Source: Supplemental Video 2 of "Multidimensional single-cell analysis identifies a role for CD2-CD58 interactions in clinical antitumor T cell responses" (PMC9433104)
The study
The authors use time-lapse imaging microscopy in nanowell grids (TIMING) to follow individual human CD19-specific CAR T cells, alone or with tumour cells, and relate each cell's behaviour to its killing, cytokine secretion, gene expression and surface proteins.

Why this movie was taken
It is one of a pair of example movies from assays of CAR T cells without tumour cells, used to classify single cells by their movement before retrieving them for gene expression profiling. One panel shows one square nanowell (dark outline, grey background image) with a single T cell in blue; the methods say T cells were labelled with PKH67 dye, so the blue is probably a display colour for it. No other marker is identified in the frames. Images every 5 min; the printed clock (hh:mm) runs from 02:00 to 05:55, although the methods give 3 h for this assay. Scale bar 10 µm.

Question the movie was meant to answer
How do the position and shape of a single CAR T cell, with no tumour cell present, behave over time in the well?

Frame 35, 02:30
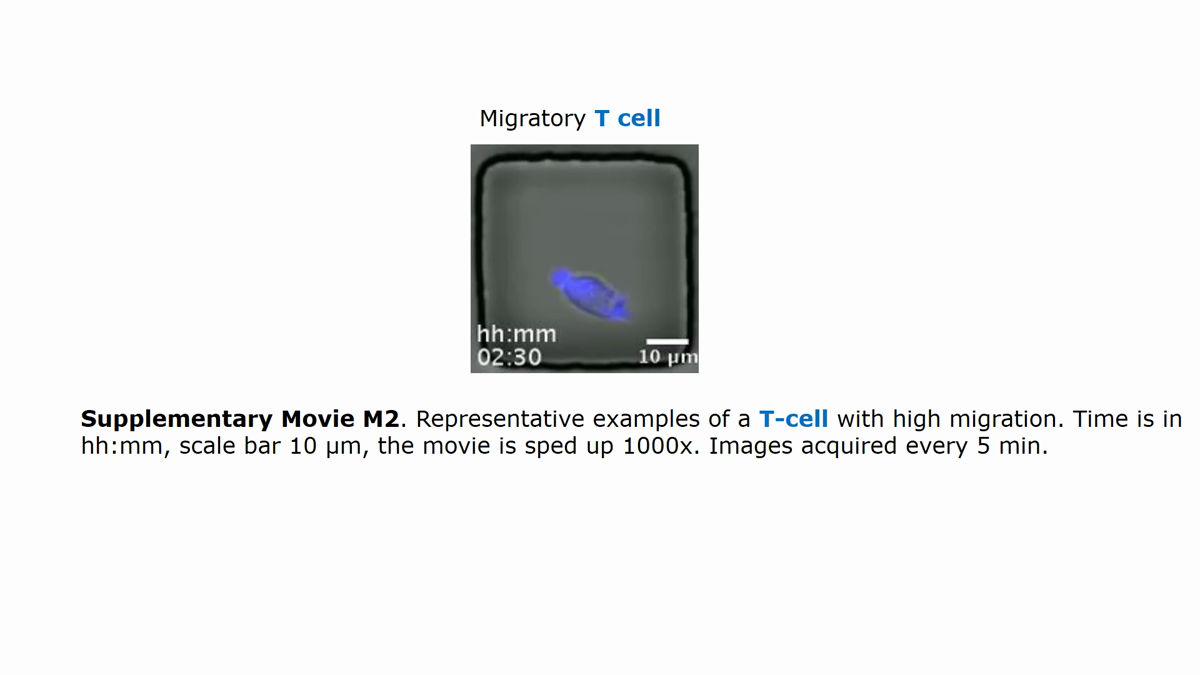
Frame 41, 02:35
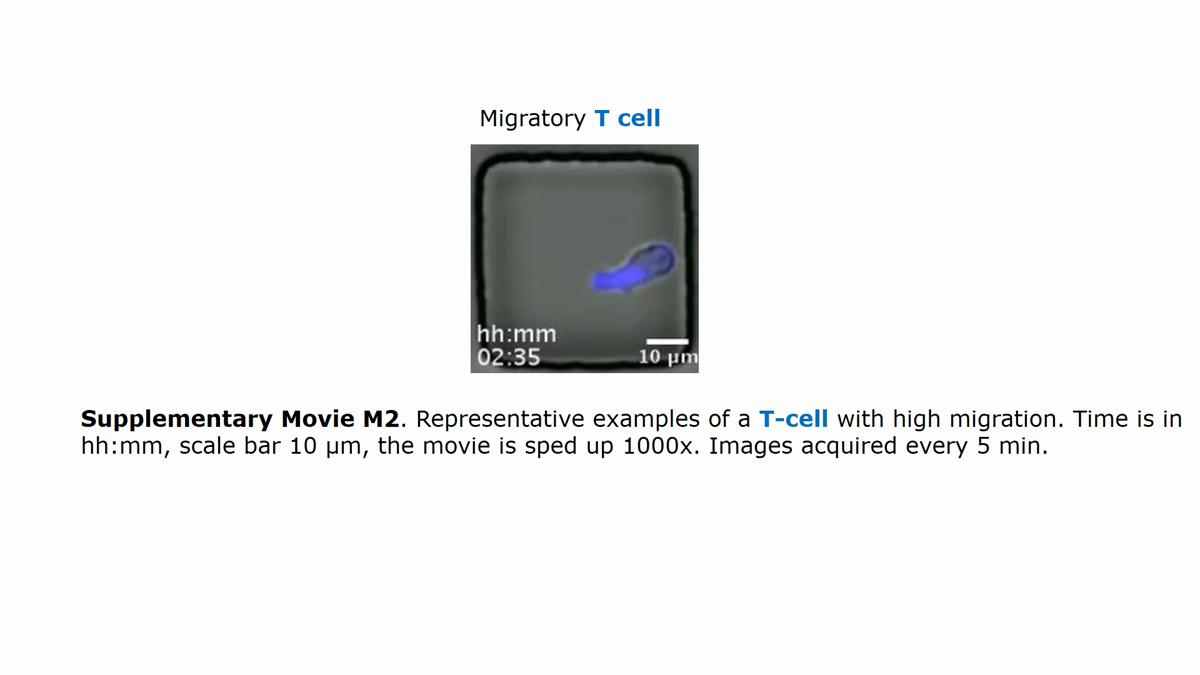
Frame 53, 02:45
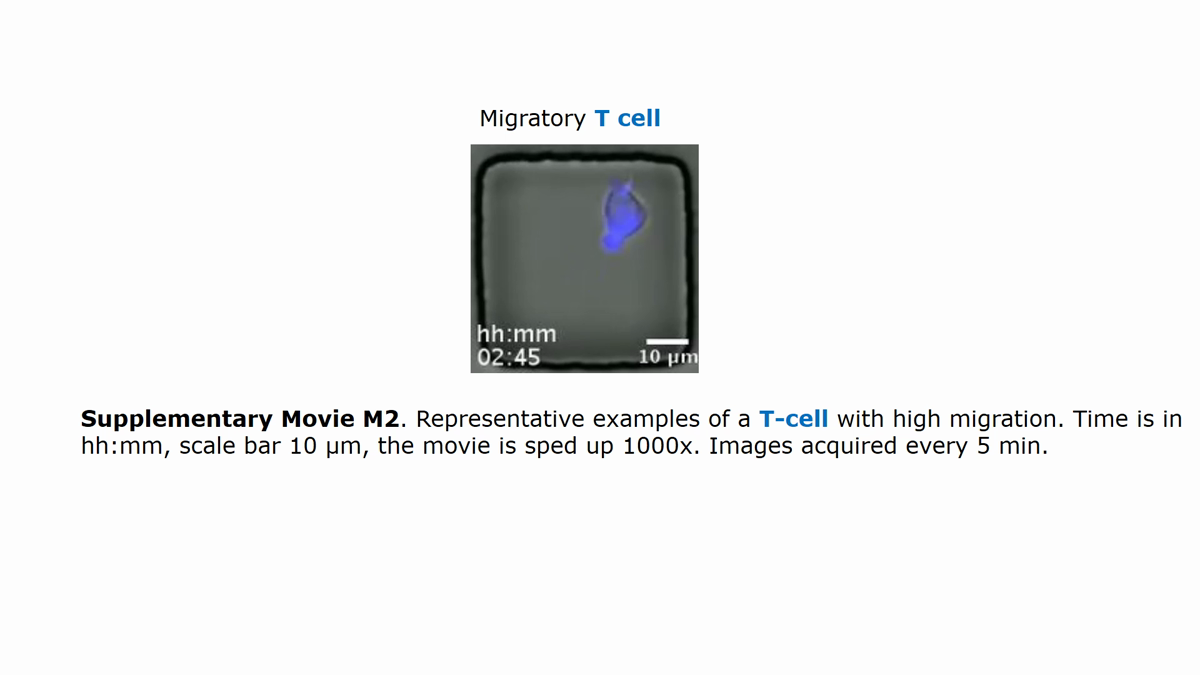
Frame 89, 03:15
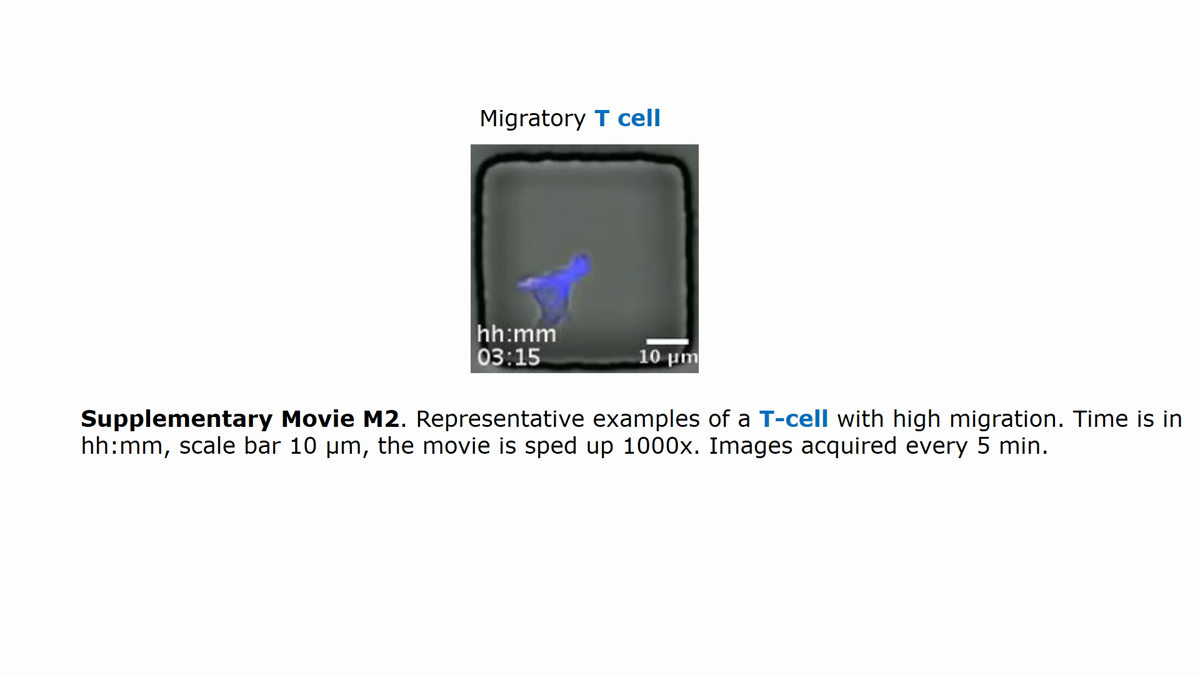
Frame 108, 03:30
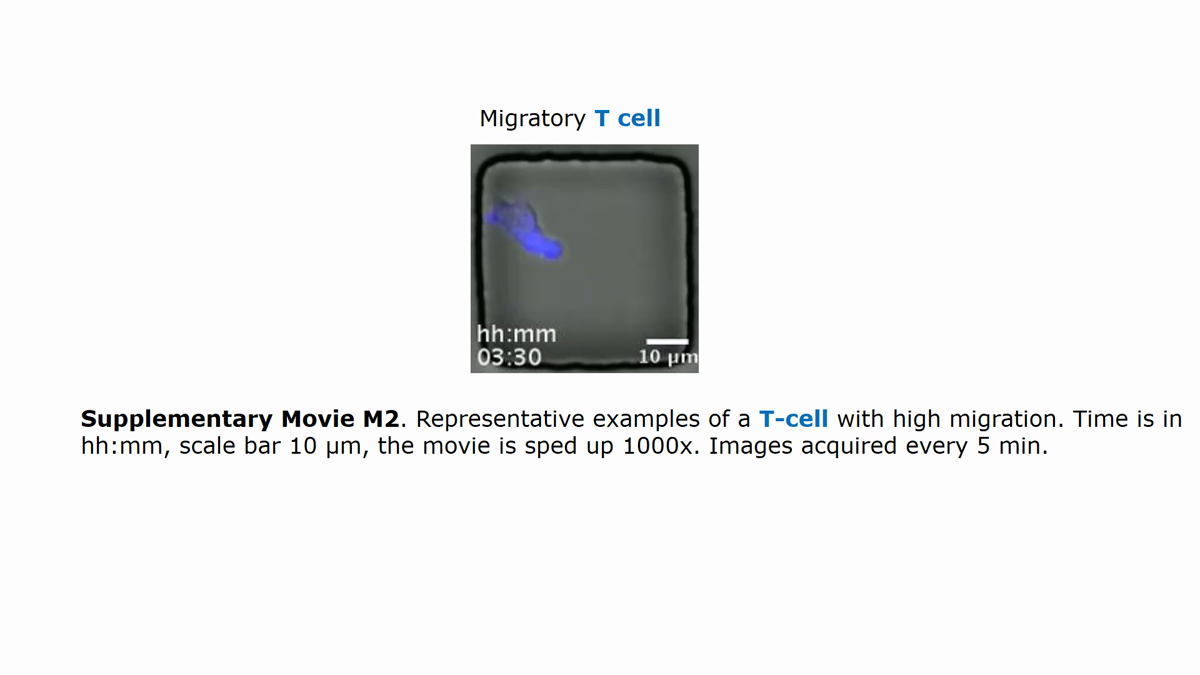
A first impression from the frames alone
Label has two poles: a strong tail and a small bright leading tip, either side of a dim oval body. Frames show: small concentrations of label sit at or near the leading tip at 02:20, 02:30, 03:40, 04:25, 04:45, 04:50, 05:20 and 05:25. They are separated from the bright tail by a dim, dark-outlined body several micrometres wide, clearest at 04:15, 05:20 and 05:30. Established: in crawling T cells the nucleus lies ahead of the uropod and most organelles lie behind it. Inference: the dim zone may be the nucleus-filled body, with little cytoplasm or endomembrane, rather than a uniformly thin, actin-rich front as the notes suggest. The tip spots would then be folded leading membrane or delivered vesicles. This would change what 'dim front' means throughout.

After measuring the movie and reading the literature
Crawling T cell's dye marks tail and tip
In one lone CAR T cell, the membrane dye is packed into the tail whenever the cell is elongated, is weak over the body in front of it, and in 22 of 37 such images brightens again in a small spot near the far end; what the dim body and the spot are made of was not tested.

The nucleus was not stained, and neither surface dye nor vesicles were distinguished, so the biology of the dim body and the tip spot is inferred, from one cell. What is seen is the distribution of dye.

The cell alternates between round and crawling shapes. When elongated, it has a brightly labelled tail in 37 of 37 images and a dim body ahead of it in 36 of 37. In 22 of 37, label rises again near the far end; none of 11 round or unpolarised images passes the same threshold. All eight times named by the first reader pass. Four of the 22 spots lie 5-6 um back, so 18 of 37 images have a spot near the very tip. The spot is small, about 9% of displayed label within the front 5 um, and nine images show essentially none. Display saturation cannot create it, and 13 of 22 spots are more than 7 um from the wall. In the eight named images the cell had just moved towards the spot end in 8 of 8, but moved on that way in only 5 of 8; images without a spot point forward about as often.

The dim zone is more likely the nucleus-containing body than a thin front, but this is less secure than first stated. For it: the body is wider than the tail in 31 of 37 images, with a dark outline and texture, and one other migratory cell in the source's Figure 2D shows a wide dim lobe with a darker core. Migrating T cells keep the nucleus ahead of the MTOC. Against it: the label core is dimmer than the rim in only 11 of 37 images, though edge blur biases that test; and at 04:25 and 05:25 the body is no wider than the tail. At 04:15, called clearest, the front is the least dim.

For the spot, folded or edge-on membrane is the simplest guess: several spots sit on pointed or ruffle-like structures, and front ruffles are known. Brightfield contrast beneath the spots is inconsistent, and vesicles remain possible.

The distal spot does not clearly repeat in any of four other movies; bright tail with dim front recurs in two. The source shows that main contrast in Figure 2D without discussing it; Figure 1 and the supplement's text add no dye data. What remains new is a minor, intermittent feature of one cell. The useful caution is that a dim front need not be free of labelled membrane; a DNA dye and surface quencher would decide the rest.

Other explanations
1) Labelled endosomes or recycling vesicles at the front: about 25%. For: compact spots; PKH dye is expected to be partly internalised after hours (general knowledge). Against: spots often lie at the margin. 5 min sampling shows no transport. Not tested.
2) Lipid-selective front domain: about 5%. GM3 at the front and GM1 at the tail are cited in PMC3131241; PKH67 preference unknown.
3) Compression, saturation or wall effect: about 5%. Against: 0 of 11 round images reach 20; 13 of 22 spots are >7 um from the wall. For: the other 9 are within 5 um, and chroma blur limits spot size and shape.
4) The whole dim front is a thin actin-rich lamella, as an alternative to (a): about 25%. For: core-dim/rim-bright label in only 11 of 37 images. Against: width, thick outline, texture. A short thin tip ahead of the body fits (a) as well.
5) Debris or a second cell at the front: very unlikely; absent whenever the cell is round.
Rivals 1-3 and 5 compete with (b); rival 4 with (a).

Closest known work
Nearest opened apart from the source: PMC2808253 (passages). Same: migrating T cells with F-actin at the front, nucleus, then MTOC and most microtubules behind it in the uropod. Differs: CCRF-CEM cells, cytoskeletal stains, no PKH dye. Left as new: only a description, in one CAR T cell, of an intermittent small PKH67 maximum near the front (22 of 37 polarised images).
PMC9433104 (source, opened): Fig 2D has the bright lobe/dim body, not the tip spot.
PMC13503823 (opened, passages; uropod statement from its abstract): organelles including endo-lysosomes move to one side, endo-lysosomes to the uropod; supports the bright tail only.
PMC3131241 (opened, passages): F-actin-rich ruffles at the front opposite flotillin caps; cites GM1 tail, GM3 front. Other labels.
PMC2965768 (opened, passages): uropod markers; cites GM3 rafts at the leading edge. Not a PKH study.
PMC60275: not in the open collection, so unread.
No PKH67 two-pole profile in a live T cell was seen in the searches; they cover titles and abstracts only.

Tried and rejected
First crop cut off the upper well; redone. A brightfield signature common to all spots was sought and not found. Rim-versus-core test of the dim body did not give the dim core expected for a nucleus in most images (11 of 37). Spot presence did not predict direction: 17 and 15 of 22 with a spot, 10 and 12 of 15 without. Mean speed to next image 7.3 um with and 5.1 um without a spot, but medians 6.0 and 4.8; not tested for significance, not used. Detector in videos 1, 4, 5 is weak because of focus, overlay colours and algorithmic orientation. A check failed on a syntax error.

